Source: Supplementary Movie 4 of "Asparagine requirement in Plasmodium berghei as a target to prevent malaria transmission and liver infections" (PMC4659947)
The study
The authors work with the rodent malaria parasite Plasmodium berghei. They compare wild-type parasites with parasites lacking asparagine synthetase, and use the drug asparaginase to lower asparagine in the blood of infected mice, to test what the parasite's own and external asparagine do at different life-cycle stages.

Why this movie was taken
It belongs to a set of live recordings of male gametocytes, with or without the gene and with or without treatment. Here the parasites are wild type. The mouse received three doses of asparaginase (50 IU each, days 5, 6 and 7 after infection). On day 8, tail-vein blood was diluted in exflagellation medium and used immediately. Exflagellation is the process in which a male gametocyte produces motile, flagellum-like male gametes. One panel, label-free bright field on a differential interference contrast microscope, 60x objective, 2 x 2 binning; there is no fluorescent marker. 300 frames, one every 20 ms, about 6 s in total. No scale bar or clock.

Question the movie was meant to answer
Do wild-type male gametocytes from an asparaginase-treated mouse exflagellate or not?

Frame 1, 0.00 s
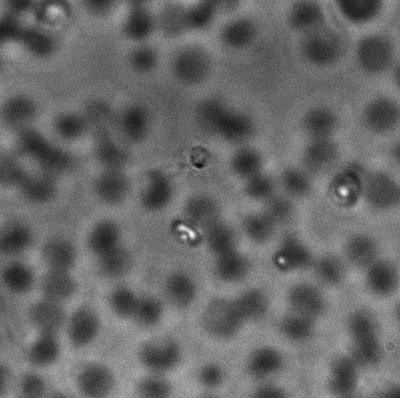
Male gametocytes of *P. berghei* are waiting, or may already be responding, among mouse red blood cells. In the host they stay arrested inside a red cell. The exflagellation medium mimics the mosquito midgut, where cooling, raised pH and xanthurenic acid trigger a calcium- and kinase-driven programme. In other studies, the male then replicates its genome three times within about 10–15 minutes, assembles axonemes in its cytoplasm, escapes the red cell and releases up to eight flagellated gametes, whose beating tugs at neighbouring cells.

This burst needs proteins and nucleotides, so asparagine could limit it. Asparaginase depletes the blood supply, but these wild-type parasites retain asparagine synthetase. The test is whether their own synthesis is enough.

Most red cells lie out of the focal plane as smooth, dark discs. One small, granular, rounded body with a dense spot at its edge lies sharply in focus near the centre of the field and is a candidate gametocyte; the spot could be haemozoin, though nothing here identifies sex or stage. Faint dark specks lie just outside one side of it, where flagella could be crossing the focal plane, but none can be followed as a thread. Several highly refractile bodies, one curved, are also unidentified. Such thin gametes beat quickly, so one still frame cannot tell an inactive cell from an exflagellating one.

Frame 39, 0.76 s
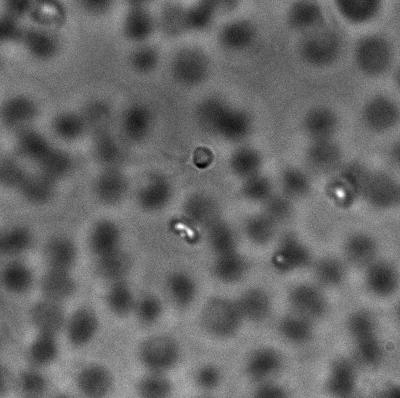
The small granular body near the centre is probably an exflagellating male gametocyte, its axonemes already beating. From the start of this interval, thread-like material on one side of it keeps changing between small arcs, pairs of dark points and short threads within 0.04–0.1 s, too fast for growth or cell crawling but expected of dynein-driven flagella. The dark points are probably filaments crossing the focal plane steeply. By 0.76 s a faint, straighter thread leads outward from the same side. No such flicker occurs on the opposite side.

The body wobbles by a small fraction of its width and ends close to where it began, while other sharply focused bodies drift. Attached flagella could push or pull it, but the movement is too small to show this. It changes from granular to a darker, sharply rimmed disc, probably by tilting or moving slightly through focus. No gamete is seen to detach.

Drift does not explain the changing threads. If the reading holds, this parasite has completed assembly of at least one axoneme despite asparaginase treatment, consistent with its own synthesis supplying enough asparagine; one cell cannot show that the rate is normal.

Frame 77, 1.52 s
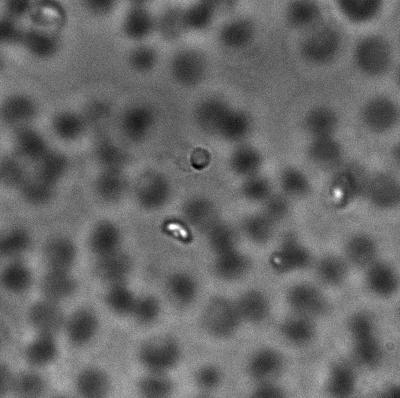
The probable male gametocyte is still beating its flagella rather than having shed them. At 0.78–0.84 s a thin, gently waved filament stretches nearly two body widths outward from the cell; by 0.94–1.00 s the material close to the cell is curled into an arc, and from 1.02 to 1.16 s a dense point on it moves in toward the body. Threads and arcs then alternate until 1.52 s, when only a fainter tangle is in focus. Dynein-driven axonemes, still attached or tangled at the cell, would stretch, curl and cross the thin focal plane in this way. No separate gamete is seen leaving.

The body shifts by about a quarter of its diameter and wobbles, but this is weak evidence of pulling: other sharply focused bodies shift the same way, suggesting shared flow. The curved refractile body travels further and presents a broader face, probably by rolling; its identity remains unknown. Beating means that ATP supply and motor function persist after asparaginase treatment; in other work this ATP probably comes from glycolysis alone, because male gametes lack mitochondria (PMC4150949).

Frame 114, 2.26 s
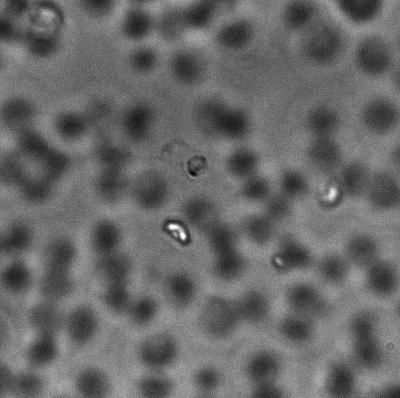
The probable male gametocyte now shows its clearest sign of exflagellation so far: flagellar material has opened from a compact tangle beside the body into a faint, wide arch. The arch begins to show at about 1.88 s, is plain by 1.96–2.06 s and is still there at 2.26 s, about one body width across, with dark points moving along it and a second strand running back to the cell. Bending waves along axonemes that are already assembled could do this; growth could not extend them so quickly. A red-cell ghost could also look like a faint ring, but the rapid reshaping on the same side favours flagella.

The body moves by roughly a quarter of its diameter, mostly sideways relative to the arch rather than away from it, and further than most nearby red cells. The other sharply focused bodies disagree in direction, so one shared current does not explain this, and a sideways push from the beating flagella is possible. The cell becomes more uneven inside while its dense spot stays at the edge, so it probably also tilts through focus. Attachment to the body is likely, and no gamete visibly swims free.

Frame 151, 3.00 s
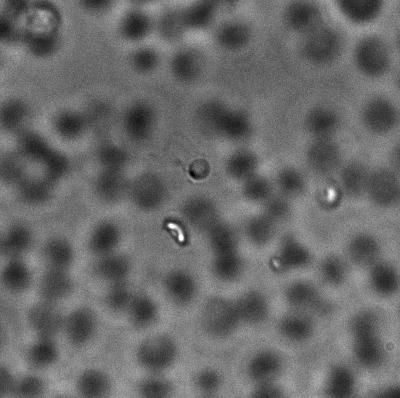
The probable male gametocyte keeps beating, and its flagella now look joined to the body. The arch tightens, with a fine strand trailing outward, by 2.38 s, and a dense point forms on it at 2.46–2.54 s. From 2.62 to 2.80 s two strands separate: a lower one whips from a long wavy thread to a short, curled stub within about 0.1 s, while an upper arch changes only slowly. From 2.86 s a dark, kinked strand runs to the cell's edge beneath the arch and remains at 3.00 s. A red-cell ghost would not reshape this way, so that alternative is now unlikely. At least two flagella are the simplest reading, but one doubled back on itself could give the same picture, so they cannot be counted.

The body edges slightly further from the flagellar side and turns from uneven to a smoother, rounded disc, while its dense spot stays at the margin. Tugging with some tilt probably explains this, rather than loss of contents. No gamete is seen to separate, so this supports active exflagellation after asparaginase treatment, but not completed release.

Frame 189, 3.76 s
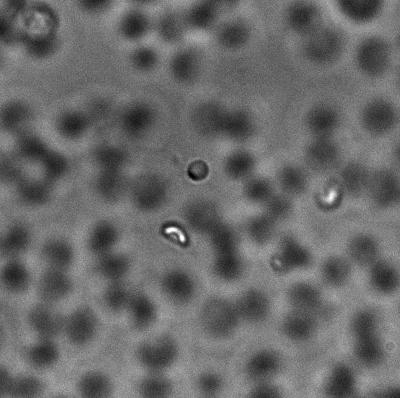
The probable male gametocyte goes on beating its flagella, with an inner strand swinging quickly beneath a more slowly changing arch. The arch persists for most of the interval, drawn out into a narrow loop about two body widths long by about 3.5 s, and a finer strand reaches beyond it at 3.24–3.28 s. Close to the body the inner strand thickens and thins at one point, which becomes the small dark speck. At 3.76 s the arch is almost out of focus and the speck dominates, but a faint strand still runs past it. The speck is therefore probably where an attached flagellum crosses the thin focal plane, not a freed gamete.

The body hardly moves, so pulling is weak here or balanced by drag. It again becomes a darker, sharply rimmed disc, as at 0.76 s, probably through tilt or a change in height rather than a change of state. The curved refractile body turns gradually, with no visible contact with the threads, so passive rotation is likely.

Dynein-driven motility has thus lasted for several seconds after asparaginase treatment, but release remains unseen.

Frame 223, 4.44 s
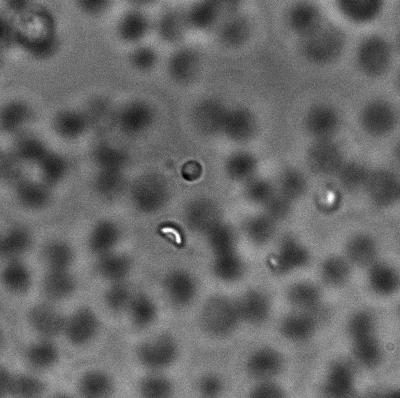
The probable male gametocyte is still beating, now in a visible rhythm. A thin strand arches out to a dark end at 3.84–3.96 s, and a second strand runs from the body through the speck. The arch then fades, but the speck, close beside the body, swings to and fro and darkens again roughly every 0.2 s, or about five times a second. Free-swimming *P. berghei* gametes have a fast beat near the same rate (PMC4150949). Debris carried alongside would not do this, so the speck is most likely a bend of an attached flagellum returning to the focal plane. The rhythm makes continued beating more secure, although less of each flagellum is in focus.

The body moves toward its flagellar side by about a quarter of its diameter, reversing the earlier displacement. This is more than most nearby red cells and the curved refractile body, but a smaller refractile body moves about two-thirds as far in a similar direction, so shared flow may account for much of it and a pull from the flagella for the rest.

The body keeps its sharp rim and dense edge spot, so nothing indicates lysis, and no gamete visibly leaves.

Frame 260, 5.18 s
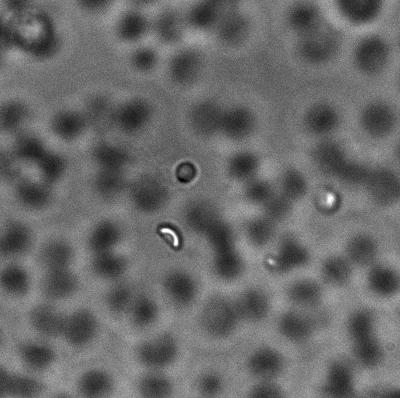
The probable male gametocyte is still beating, though less of its flagella lies in focus. The strand beside the body goes on sweeping to and fro several times a second: the speck returns as a short thread at 4.60–4.72 s and as a dense point at 5.00–5.08 s, and a faint line reaches outward at about 5.12 s. At 5.18 s nothing clear is in focus, as between earlier sweeps. Because the speck keeps coming back at the same place beside a moving cell, an attached flagellum is the best reading, and a lasting pause or unseen detachment is unlikely by then.

The body drifts by roughly a quarter of its diameter, partly toward and partly sideways to its flagellar side. Other sharply focused bodies move in a similar direction by about half as much on average, and they share its small forward and backward steps. Shared flow or vibration therefore explains the unevenness and about half of the drift; the remainder could be flagellar pull.

The body keeps its sharp rim while its dense edge spot becomes less prominent, probably because the cell rotates. Nothing suggests lysis.

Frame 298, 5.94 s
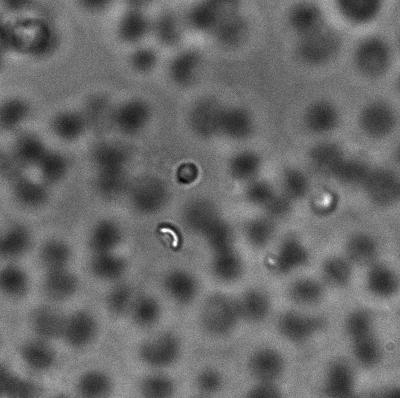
The probable male gametocyte goes on beating until about 5.6 s, after which its flagella leave focus. A fine straight thread stretches outward at about 5.36 s and again at 5.44–5.50 s, reaching about two body widths from the cell, and the strand close to the body keeps swinging until 5.5–5.6 s. From then to 5.94 s no movement beside the cell can be told from background, so beating may continue out of focus, pause, or have ended with an unseen detachment.

Between 5.18 and 5.30 s the body jerks by nearly a fifth of its diameter and partly recoils by 5.36 s. The curved body jerks about two-thirds as far in nearly the same direction, and the other sharply focused bodies share the sideways part of the movement, so a common disturbance of the fluid or the slide explains most of the jerk. A flagellar stroke may have added the rest, but the jerk is not good evidence of one.

The dense edge spot becomes prominent again, probably as the cell rotates, and the rim stays intact.

Over nearly six seconds, the reshaping threads show that a probable wild-type male can exflagellate after asparaginase treatment, consistent with its own asparagine synthesis being enough. Gamete release was not seen, and one cell gives no rate.

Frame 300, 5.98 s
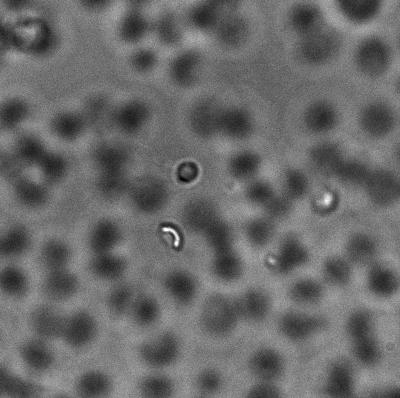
The probable male gametocyte does not visibly change over these last 40 ms: its body stays in place, with its rim and dense edge spot intact, and no flagellum can be followed beside it. The curved refractile body shifts only as much as the small trembling shared by all the sharply focused bodies, so it shows no new push or flow.

This interval covers only part of a flagellar beat, about a fifth of one at the rhythm seen earlier, so a still body does not mean that the axonemes have stopped. They may be beating out of focus, be between strokes, or have detached unseen. The stillness therefore adds nothing for or against exflagellation. The case after asparaginase treatment rests on the threads that kept reshaping beside this cell from the first frames until about 5.6 s.

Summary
Male gametocytes wait inside red cells until mosquito-like conditions, here supplied by the medium, activate them. In other work, they then replicate DNA, assemble axonemes and release up to eight motile gametes within roughly 10–15 minutes. This movie samples six seconds, so it can show beating but not the preceding replication or assembly.

One small, granular body, probably an activated male, carries the evidence. Threads on one side reshaped within 0.1 s from the first frames, stretched nearly two body widths at 0.80 s, opened into an arch by about 1.96 s, separated into two strands at 2.62–2.80 s and appeared joined to the body by 3.00 s. A strand close to the body then swung about five times a second until about 5.6 s, near the fast beat of free gametes in other work (PMC4150949). Dynein-driven bending of existing axonemes explains such speed; growth does not. The body moved sideways to the flagella, then away, then back toward them between 3.76 and 5.18 s; part of the last movement, and most of the jerk at 5.18–5.36 s, was shared with other focused bodies. Neither lysis nor gamete release was seen.

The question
Probably yes: a wild-type male from an asparaginase-treated mouse can exflagellate. The best evidence is the reshaping threads, especially at 0.80, 2.06–2.80 and 3.84–3.96 s, with the rhythmic swing after 3 s; the single frames at 0.00, 1.52, 5.18 and 5.98 s would not show it alone. Sex is inferred from the threads, flagella cannot be counted, and no free gamete is seen. The untreated wild-type movie of this study shows a similar small body with threads on one side. In the sampled frames of the movie of treated parasites lacking the gene no such cell is visible, and its caption reports no exflagellation in multiple fields over 45 minutes. That contrast supports the parasite's own asparagine synthesis being enough here, although residual blood asparagine or amino acids from digested haemoglobin could also contribute. One cell gives neither a frequency nor evidence of fertility.

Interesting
First, threads appeared on only one side. The untreated wild-type male does the same, so the drug need not be the cause. Axonemes may emerge from a shared site, others may beat out of focus, or other gametes may already have left. My confidence is low. Fast multi-plane imaging with labelled tubulin would distinguish these.

Second, an inner strand swung quickly while an upper arch changed slowly between about 2.6 and 3.7 s. These may be two flagella, one partly held against the surface or the cell, or one flagellum doubled back with its far part restrained. My confidence in two strands is moderate, in two flagella low. Labelled axonemes followed in three dimensions would decide.

Third, the body moved more than several neighbours, but its steps and jerk were largely shared with other focused bodies. Flagellar pushing and pulling probably adds to flow and vibration; my confidence is low. Tracking it alongside passive beads, with and without a dynein inhibitor, would test this.

Fourth, the body alternated between a granular and a smoother, sharply rimmed look several times, while its dense spot stayed mostly marginal. The reversals make tilt or focus likelier than reorganised contents. The spot could be haemozoin. Polarised-light imaging, DNA dye and focal stacks would separate pigment, nucleus and rotation.

